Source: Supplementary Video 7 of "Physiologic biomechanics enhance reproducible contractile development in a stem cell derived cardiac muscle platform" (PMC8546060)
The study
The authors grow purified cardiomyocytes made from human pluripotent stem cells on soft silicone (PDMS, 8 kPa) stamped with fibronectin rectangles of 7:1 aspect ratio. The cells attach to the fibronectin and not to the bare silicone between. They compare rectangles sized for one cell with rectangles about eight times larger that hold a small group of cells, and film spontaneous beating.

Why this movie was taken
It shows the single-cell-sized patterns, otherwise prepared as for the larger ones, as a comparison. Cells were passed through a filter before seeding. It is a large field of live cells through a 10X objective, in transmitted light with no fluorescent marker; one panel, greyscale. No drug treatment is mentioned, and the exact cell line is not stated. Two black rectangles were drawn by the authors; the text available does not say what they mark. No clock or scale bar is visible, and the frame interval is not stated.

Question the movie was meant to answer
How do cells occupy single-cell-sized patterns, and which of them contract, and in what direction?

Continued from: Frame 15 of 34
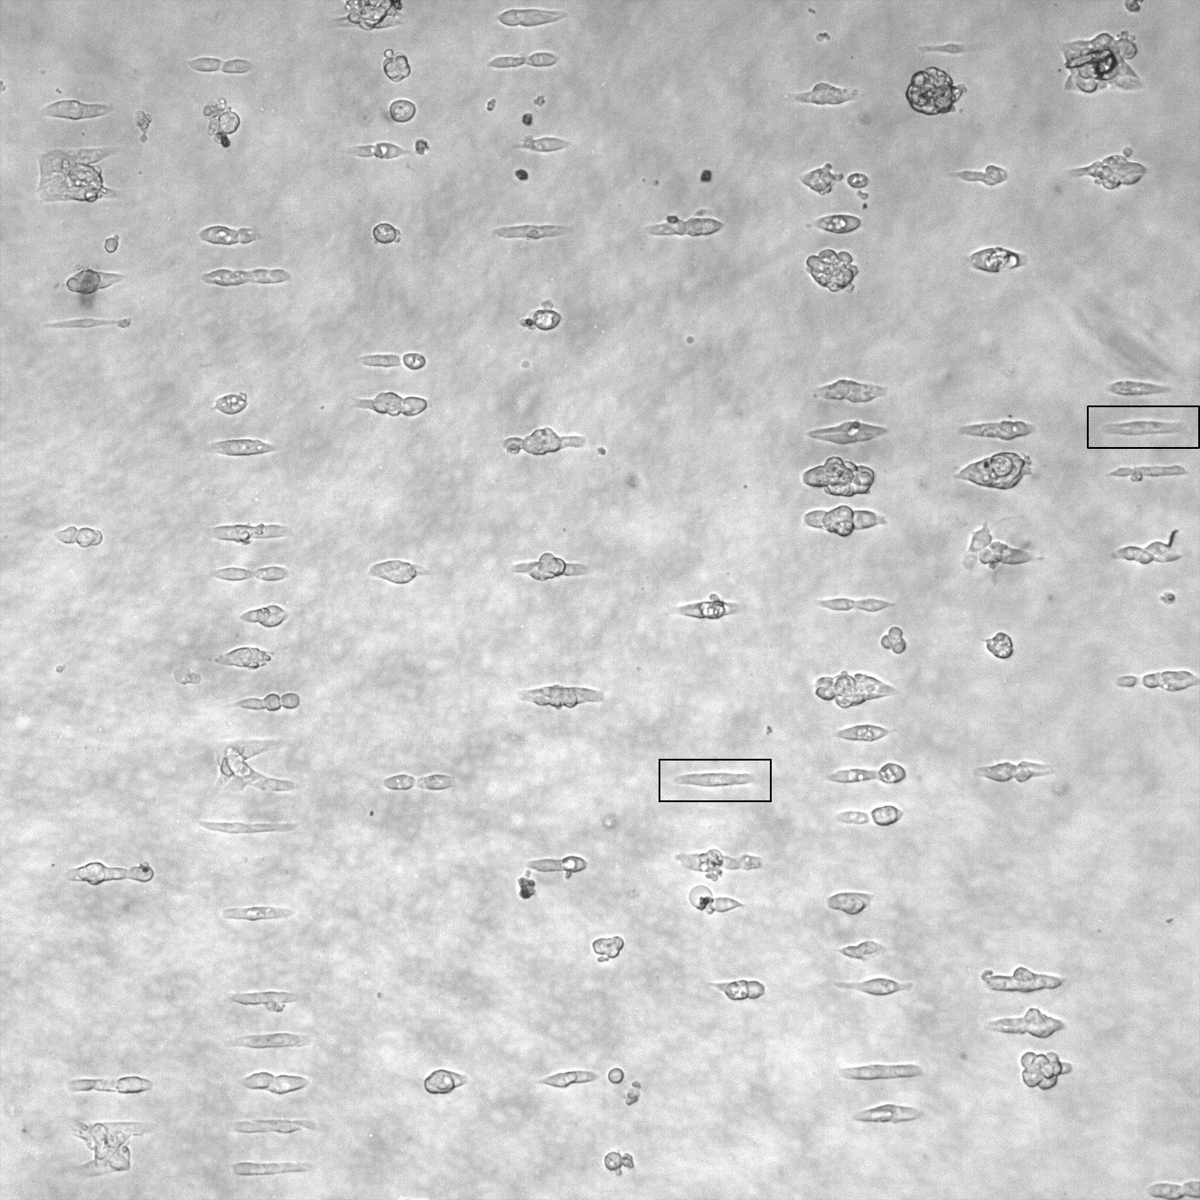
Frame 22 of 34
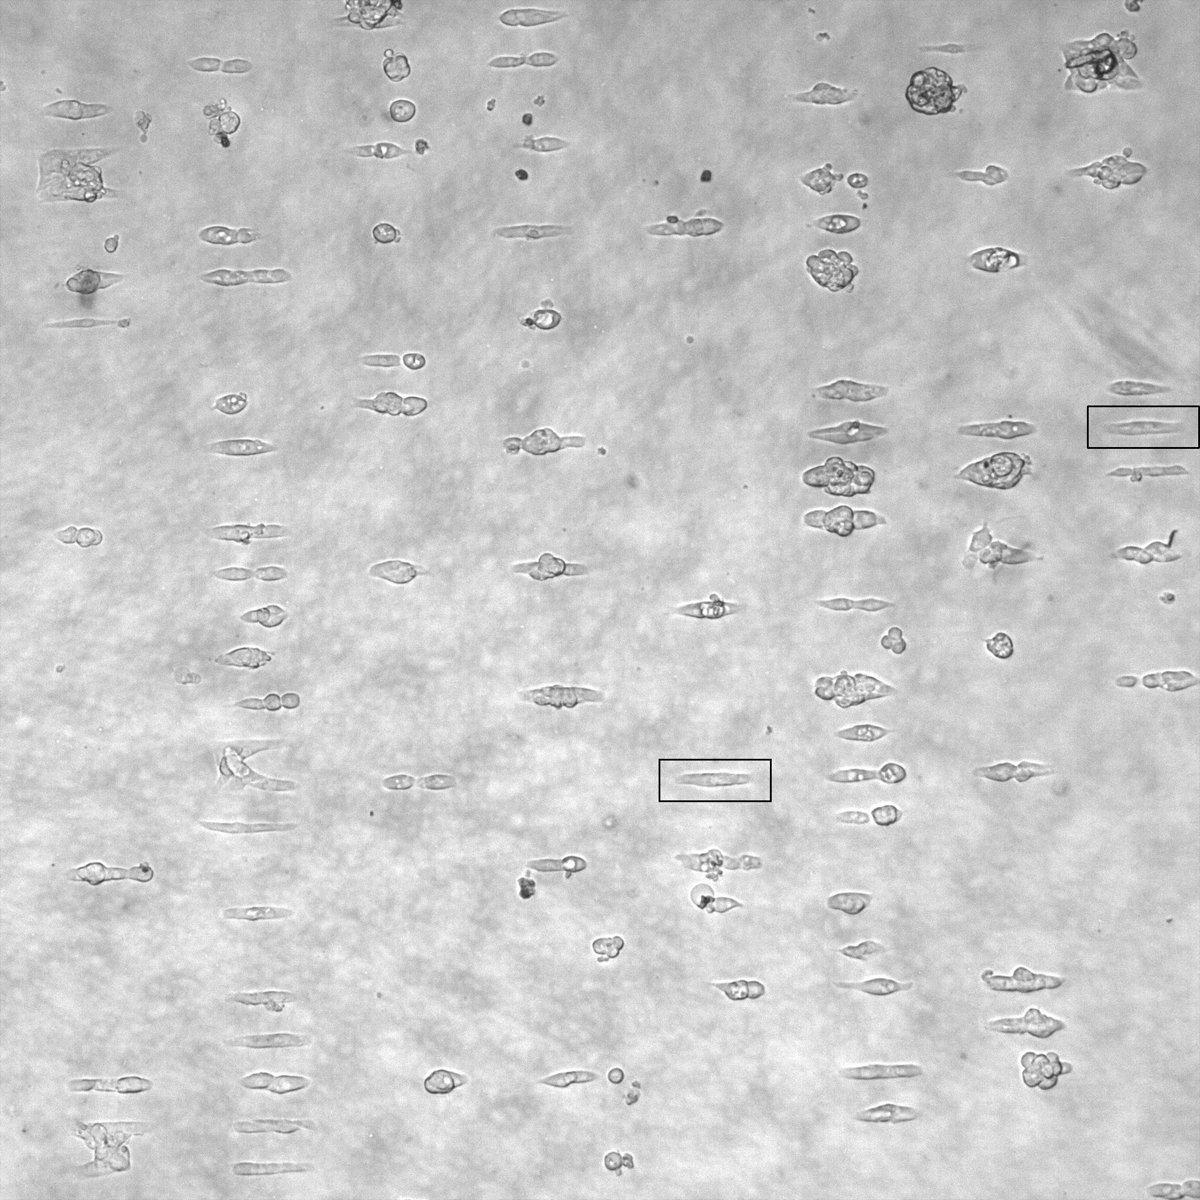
The central boxed cardiomyocyte beats a second time, shortening at about frames 18 to 19, peaking near frame 20 and still partly contracted at frame 22. This twitch comes about 16 frames after the first and has nearly the same size, again with both tips drawn inward and the middle widened. A repeat of this kind fits regular automaticity in a lone cell that has no neighbour to excite it.

The bridging groups, including the one near the upper left corner, relax from their contractions, and the tapered cell beside the balloon shortens again. The clump near the other upper corner rests throughout. Beating therefore occurs in lone cells, pairs and groups alike, each on its own schedule.

The clumps contract without resolving into single cells: their rounded cells stay piled together rather than flattening onto fibronectin. Cadherin contacts probably hold them to each other, and little fibronectin may be left for the upper cells to reach. Their movement is less cleanly lengthwise than that of spread cells, as expected if their myofibrils are not organised by the pattern.

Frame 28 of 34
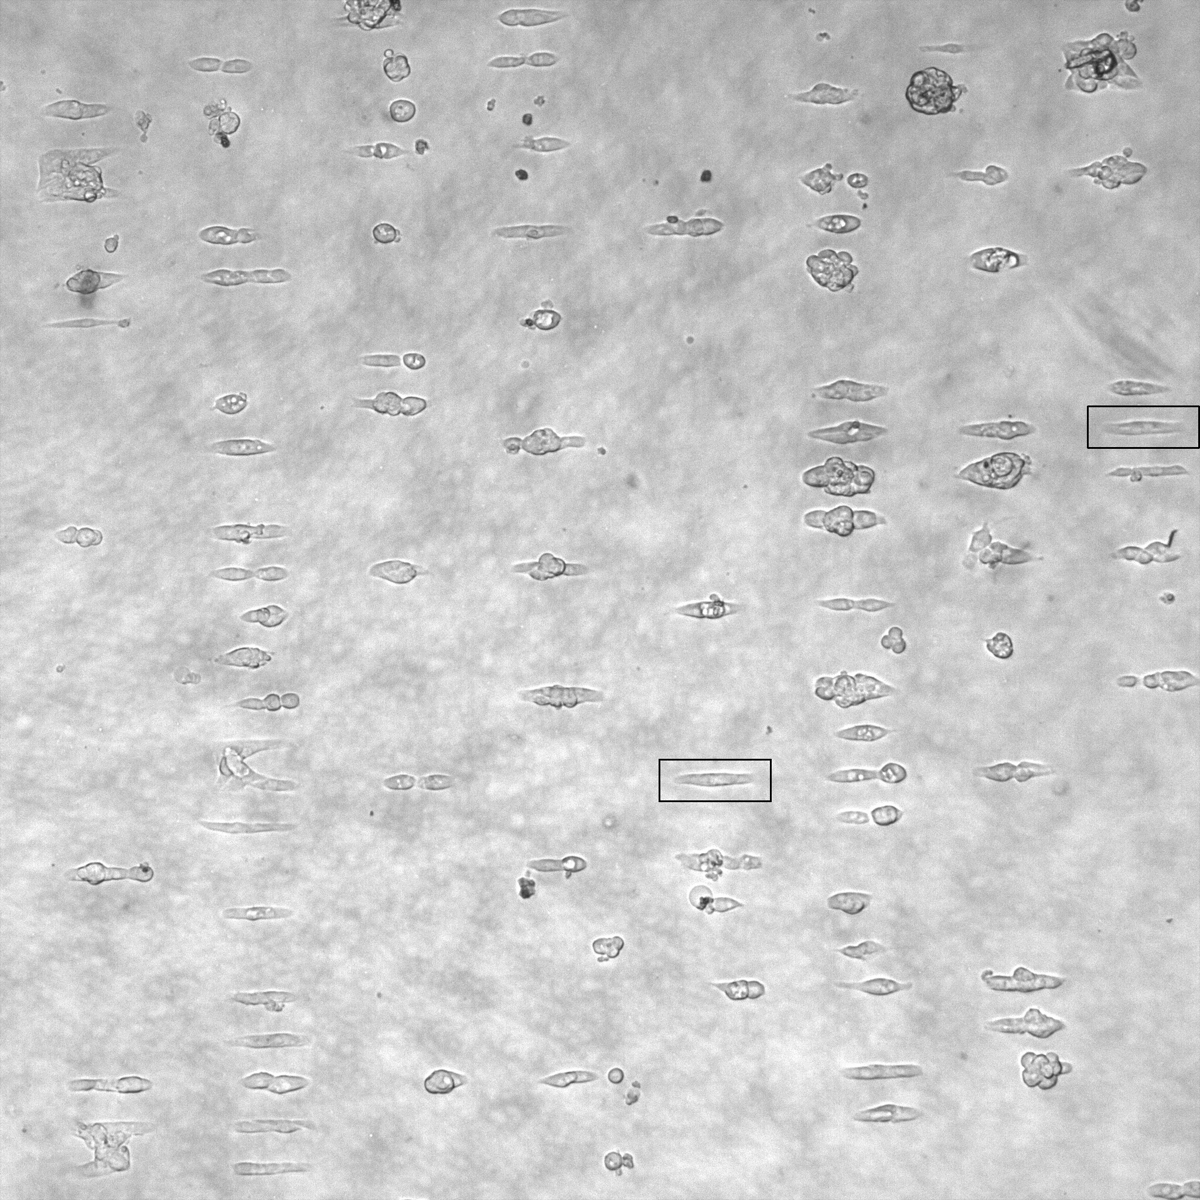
The cardiomyocytes keep cycling. The central boxed cell finishes relaxing, while the other boxed cell and the cell with the large inclusion make their second twitches, about 13 and 14 frames after their first. The end-to-end pair to the left of the central box makes its third, with both halves again moving together, and is near peak at frame 28. The multicellular clump near the upper corner also starts another beat. Different intervals on neighbouring islands fit local pacing rather than one driving rhythm.

Just below the central boxed cell, one island carries a smooth, pale balloon against a dark, granular body and a small tapered cell. The tapered cell relaxes here, and the balloon shifts away with it without changing size, so it is cargo on a beating neighbour. The balloon is probably a large membrane bleb on an injured cell, where membrane has come away from its actin cortex and filled with fluid, although a swollen dead cell is also possible. The damage probably came earlier, perhaps during dissociation or seeding. Such a cell takes up fibronectin and loads its neighbour, so occupancy alone overstates the yield of working single cells.

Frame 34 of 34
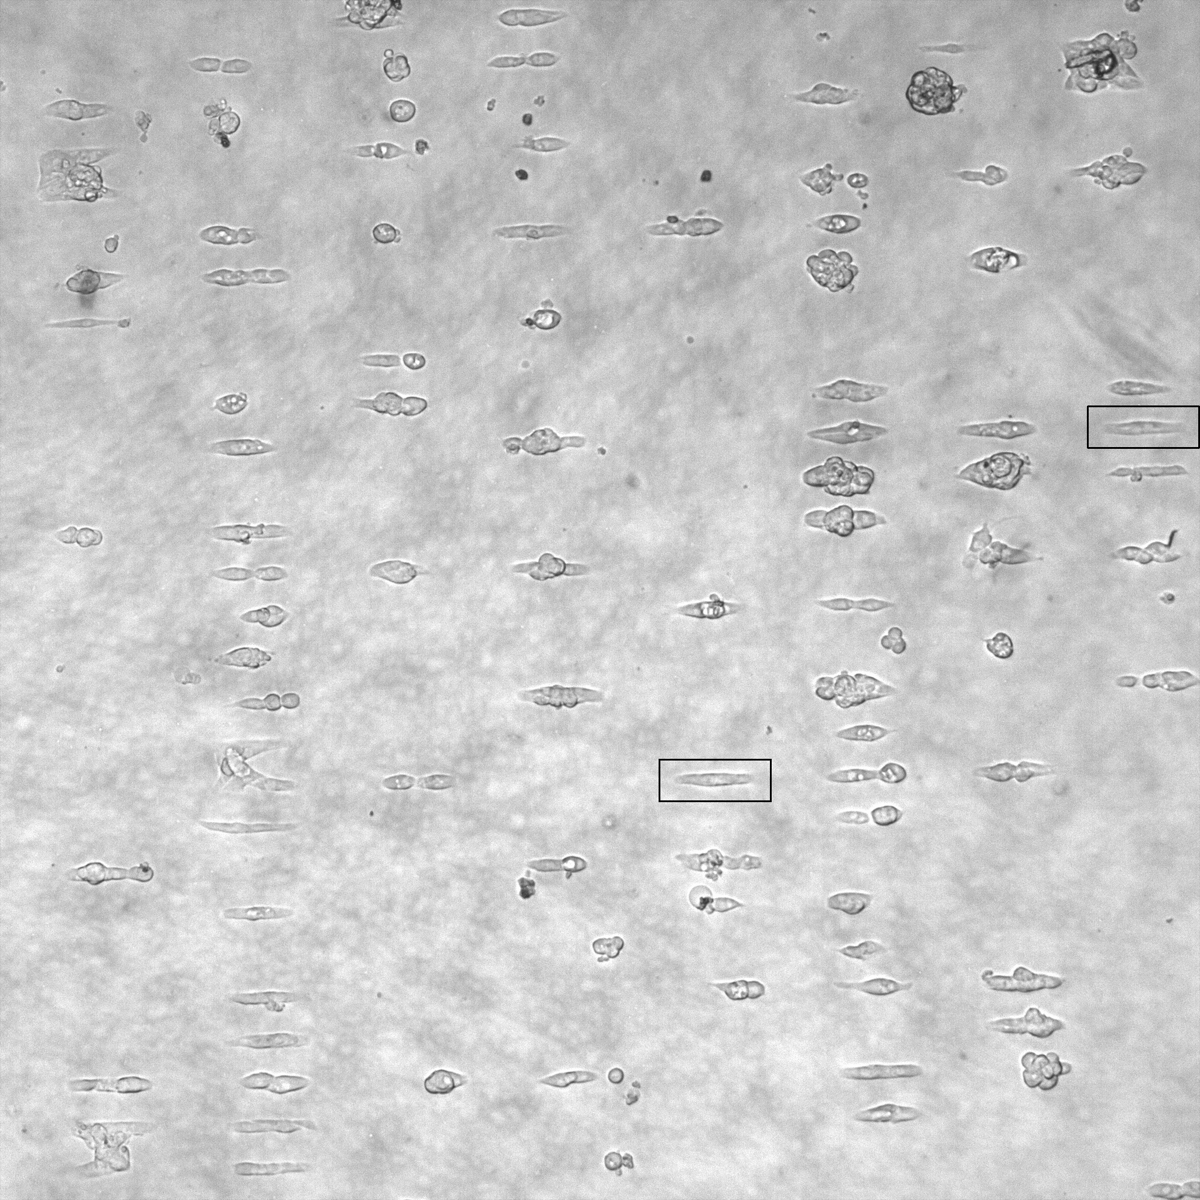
The cardiomyocytes end the movie still beating out of step. Both boxed cells are at rest and the pair beside the central one has relaxed. Both bridging groups on the left are contracted again, and the irregular group below the edge-side box is starting its next twitch, so its altered free edge is real contraction. The spread cell with a rounded neighbour, just above the grape-like clump, is also shortened. The compact, cup-shaped group beside that column contracts for the first time in the movie, after about 30 quiet frames, so some slow beaters could be missed in a film this short.

Over the movie, about four in five occupied sites show beat-like motion, most repeating every 11 to 21 frames. In about two thirds of these the motion is clearly larger along the island than across it. Yet many beating sites hold pairs, poorly spread cells or clumps, probably because cell-cell adhesion and uneven seeding compete with the pattern. The scarce outcome is the combination wanted for measurement: one cell that fills its island and shortens uniformly lengthwise.

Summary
Integrins anchor human stem-cell-derived cardiomyocytes to the fibronectin islands, and the islands' shape stretches well-spread cells along one shared axis. In other work, 7:1 patterns give single cells this elongated form, and contractile force peaks near that aspect ratio [PMC11208611]. Occupancy is uneven and stable: lone tapered cells, end-to-end pairs, rounded cells, clumps, bridging groups and many empty sites, with no attachment, detachment or migration seen. Against this fixed layout most islands beat. The central boxed cell shortens by about 2% and widens by about 5% at frames 3 to 6 and again at 19 to 22. The other boxed cell shortens by about 1% near frames 11 to 12 and 24 to 25. Most beating islands repeat every 11 to 21 frames and stay contracted for about 4. Each recovers fully and follows its own phase, and neighbouring islands are hardly more alike than distant ones, as expected if each island paces itself. The balloon below the central box keeps its size while the tapered cell attached to it carries it back and forth.

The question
The movie answers this fairly well. Single elongated cells are common, but many islands carry pairs, rounded cells or clumps, and many others appear empty. About four in five occupied sites (75 of 94 followed) show beat-like motion, though some are faint; sites that stayed still could be slow beaters, very weak, dead or non-muscle. The thin, well-spread cell below the left bridging group never moves, so elongation does not guarantee a beat. Direction is mostly lengthwise: in about two thirds of beating sites motion along the island clearly exceeds motion across it, and the boxed cells draw in along the island. Clumps and some bridging groups move less cleanly. Lone, island-filling cells with uniform lengthwise beats are a minority. The frame interval is unknown, so beating rates in seconds cannot be given.

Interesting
First, many islands hold two similar cells joined at a narrow waist. They could be two settlers, sister cells, or one cell whose division failed to finish. In several, including the pair left of the central box, both halves move within the same frame at every beat. That fits gap-junction coupling or a shared cytoplasm, but one half could partly tug the other. Nuclear and membrane labels, calcium imaging of each half and a gap-junction blocker would distinguish these.

Second, several cells contain bright, rounded inclusions. They could be vacuoles from dissociation stress, lipid droplets or engulfed debris. They do not mark silent cells: the spread cell above the central box beats about every 17 frames, and the cell with one large inclusion below and to the left of that box makes one of the clearest twitches. I am sure of the beating and unsure what the inclusions are. Lipid and lysosome dyes with a viability stain would identify them.

Third, groups spanning neighbouring islands keep inward-curved edges even when relaxed, then pull further in at each beat. I am moderately confident that steady tension and a cardiac twitch act together; non-muscle cells left after purification might supply some of the steady part. Troponin and vimentin staining, traction microscopy, and blebbistatin (which blocks both myosin types) compared with a cardiac myosin inhibitor would test the source.

